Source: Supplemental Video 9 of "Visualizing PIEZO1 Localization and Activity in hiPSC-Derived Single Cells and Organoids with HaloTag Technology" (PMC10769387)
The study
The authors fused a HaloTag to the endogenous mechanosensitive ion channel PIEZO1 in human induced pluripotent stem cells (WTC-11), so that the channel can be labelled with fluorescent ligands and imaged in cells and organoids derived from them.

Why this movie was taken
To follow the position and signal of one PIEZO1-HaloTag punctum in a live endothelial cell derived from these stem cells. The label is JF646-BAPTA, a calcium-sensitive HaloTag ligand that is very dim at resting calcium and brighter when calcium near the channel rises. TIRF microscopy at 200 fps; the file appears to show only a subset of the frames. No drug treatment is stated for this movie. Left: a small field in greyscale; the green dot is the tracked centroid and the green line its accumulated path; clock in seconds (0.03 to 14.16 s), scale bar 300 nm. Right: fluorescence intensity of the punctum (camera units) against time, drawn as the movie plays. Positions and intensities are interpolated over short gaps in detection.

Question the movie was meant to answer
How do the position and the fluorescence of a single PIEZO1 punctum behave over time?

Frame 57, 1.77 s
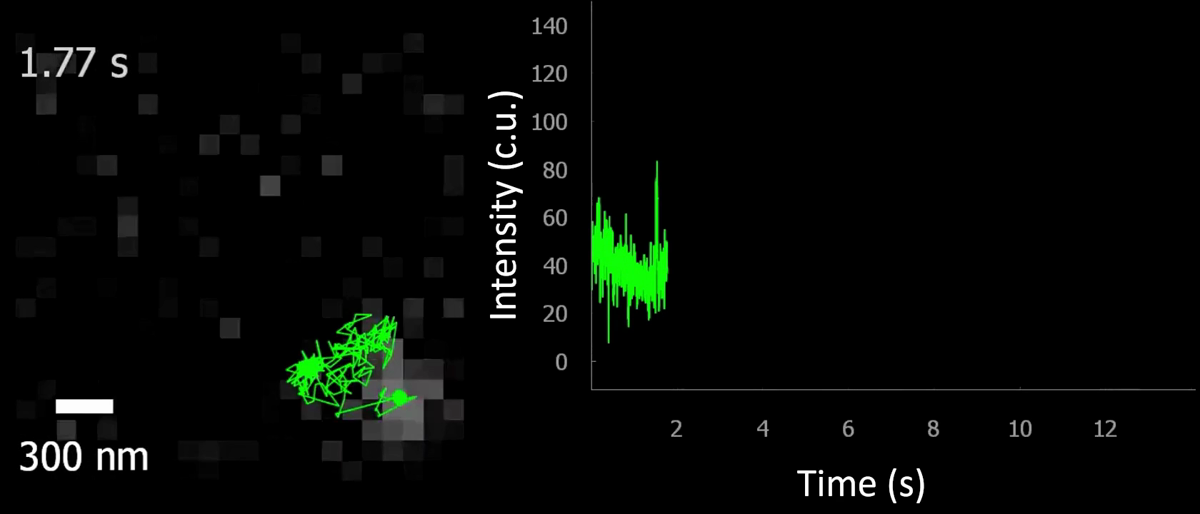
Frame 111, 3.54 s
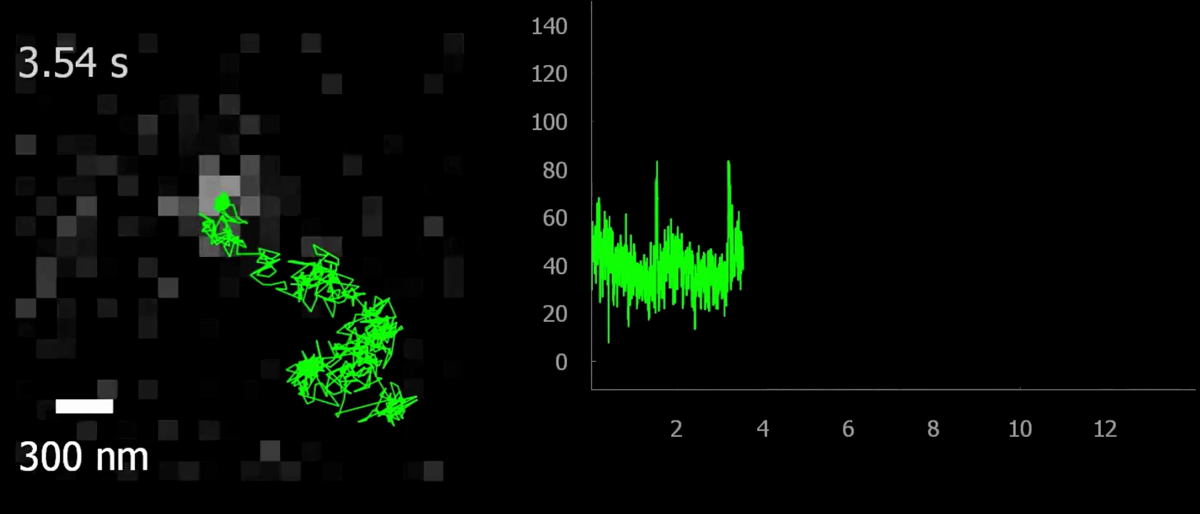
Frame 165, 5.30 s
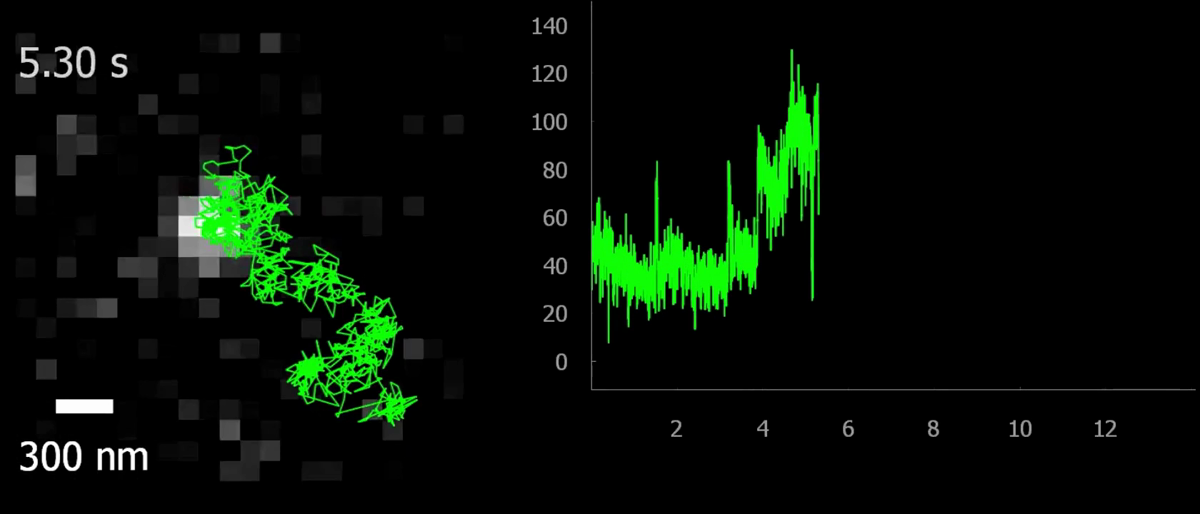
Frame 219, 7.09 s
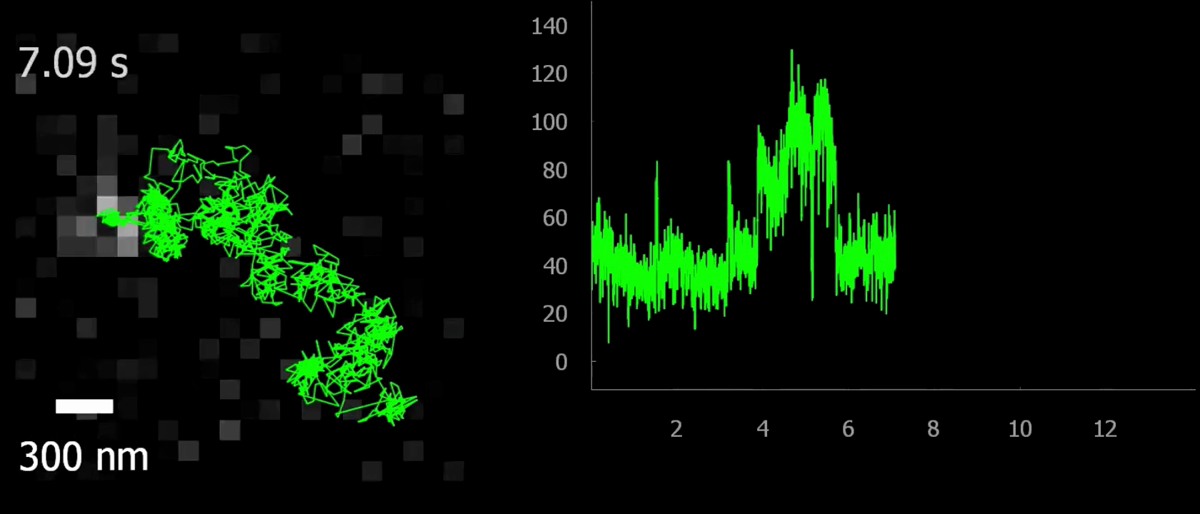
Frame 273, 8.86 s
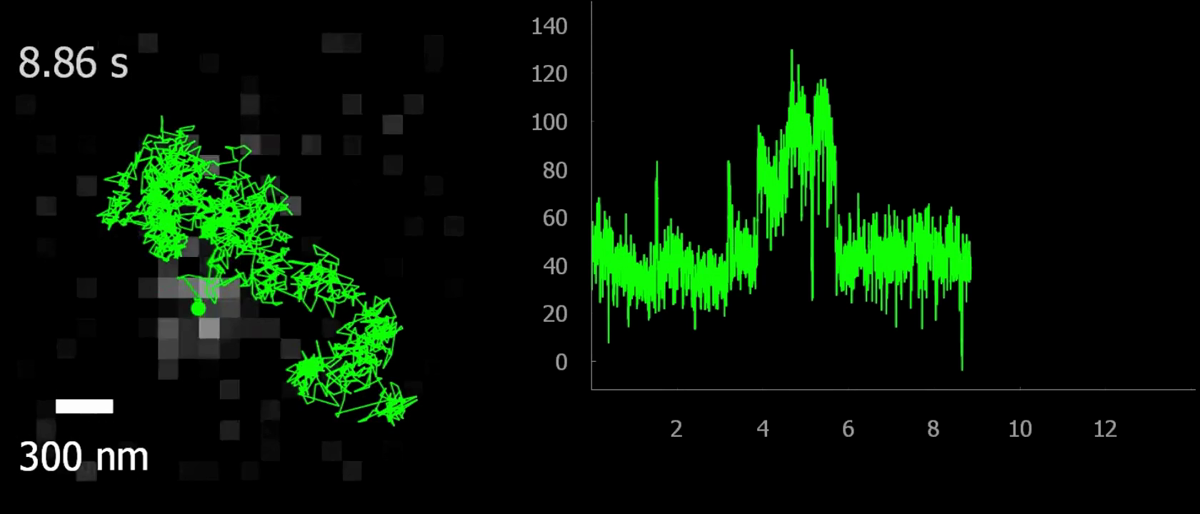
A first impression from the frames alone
In the brief dip, all the extra signal vanishes together and returns together. The trace falls from about 100 to about 25-30 units, close to the usual low level rather than zero, and is bright again within about 30 ms. If the roughly 75 and 100 unit levels were two additional independently blinking dyes above a floor of about 40, both would have to go dark and relight at nearly the same moment. One shared cause, such as a brief pore closure lowering calcium at every dye, or loss of a single very bright emitter, is simpler. This is one of the few features that favours a calcium change over independent blinking. It is one dip, and a single second dye whose brightness drifts would also explain it.

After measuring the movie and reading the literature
Brief dimming reaches the usual low level
In the middle of a bright episode, one labelled PIEZO1 spot dims once for a few hundredths of a second to its usual low brightness and recovers; the dip is real, but one dip cannot show whether a channel closed, and one of about two light sources blinking off explains it at least as well.

One dip in one punctum: that is the sample. The deciding tests (full-rate data, a calcium-insensitive JF646 ligand, control of calcium influx) cannot be run on these files.

The dip is real. Between 5.12 and 5.18 s the intensity falls from about 72-98 to 26-27 camera units and recovers within two movie frames. The raw image is dim at frame 160 and bright before and after at the same place. The minimum fits the noise around the usual 36-45 unit floor. No other bright-state dip in this movie reaches the floor.

That several extra levels vanish together is not shown. The bright episode has one jump at 3.9 s, a sag and a gradual climb, with no clear step between 75 and 100, although noise could hide a small one. One added emitter of drifting brightness is enough, and then 'together' says nothing.

A trapped punctum in media-9.mp4 (1 of 2 other movies) behaves similarly. It jumps between about 94 and 40-50 units. Excursions of more than 40 units from its bright level are 5 down and 0 up, so some dips are real, but many shallower ones could be noise. Its floor dips to about zero and ends in a single step, as expected if the floor is one emitter.

Is it closure or blinking? For closure: 95 over 40 is close to the 2.4-fold open-to-closed ratio measured with this dye on Orai1, and the source paper reads 4 ms transitions as gating. Against: on Orai1, fluorescence decays with a 30 ms time constant when influx stops, while blinks finish in under 10 ms. With noise matched to this movie, a 35 ms dip reaches the observed depth in 26% of simulated steps, 5% with a 10 ms decay, 0.5% with 18 ms and 0.03% with 30 ms. Slow decay is therefore unlikely, but a 10 ms decay is not excluded; my first model had too little noise and overstated this. Blinking of one of about two emitters is my preferred reading at about 60%; the dye count is inferred.

The source paper plots this trace as Fig. 3J, dip included, without comment in the passages read, and interprets multiple levels as channel clusters. Other traces show brief downward dips, for example Supp. Figs 10 and 13C. The nearest paper opened, PMC13192893, shows that the dye blinks at saturating calcium and argues that the PIEZO1 flickers are consistent with blinking. What is left as new is one more ambiguous example. Tracks also interpolate gaps up to 90 ms, so deeper dips may be hidden. The dip does not favour calcium change over blinking.

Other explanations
1. Brief pore closure lowering calcium at all dyes of one channel (the first reader's favourite), ~18%. For: 95 to ~40 is a ratio of about 2.3, close to the 2.4-fold open/closed range measured on Orai1-HaloTag, so the nonzero floor is where a closed channel would sit; the source paper reports transitions complete within 4 ms at 500 fps and calls them gating. Against: with tau 18-30 ms the dip is too deep for its length; in media-9.mp4 the floor dips to zero and ends in one step. With tau 10 ms or less it survives.
2. One of two PIEZO1 channels in a cluster closing while the other stays lit, ~15%. For: the authors' own reading of multiple levels. Against: same kinetics. From this trace it cannot be told from blinking if calcium clears fast.
3. Two or more extra dyes blinking off together by chance, ~4%. Only one added unit is shown, so not needed.
4. Tracking, interpolation, focus or ROI error, ~3%. Against: raw frame 160 is dim and frames 159 and 161 bright at the same place. Caution: gaps up to 90 ms are interpolated, so dips to true zero can be hidden in tracked traces, which favours seeing nonzero floors.

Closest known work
PMC13192893 (bioRxiv 2026, Orai1-HaloTag with JF646-BAPTA), opened in passages. Same: same dye, TIRF puncta; shows blinking at saturating calcium, gives criteria (fully dark level, faster than calcium unbinding), says the PIEZO1-HaloTag signals that reach zero are consistent with blinking, and notes that blinks can reach the closed level when few dyes are present. Differs: other channel, voltage control, no dip to a nonzero floor in a mobile PIEZO1 punctum. Left as new: only this single example and its depth-versus-length check.
PMC10769387 (source) and PMC12217361 (published version), opened in passages: multiple levels read as channel clusters.
PMC8555984 (Piezo1 channels as independent mechanotransducers) and PMC11007442 (Piezo1 subconductance states): abstracts only, not opened.

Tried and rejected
Tracking artefact: rejected by raw-image photometry. Sub-steps from anti-aliased line positions: not resolvable; the 0.09 px shift did not separate the models. First depth model: withdrawn as under-noisy, replaced by a check. Counting every media-9.mp4 excursion below 62 c.u. as a dip: withdrawn after the up/down comparison. Two-added-level premise: no clear step. Supp. Fig. 7 as a blink control: not the same fluorophore.

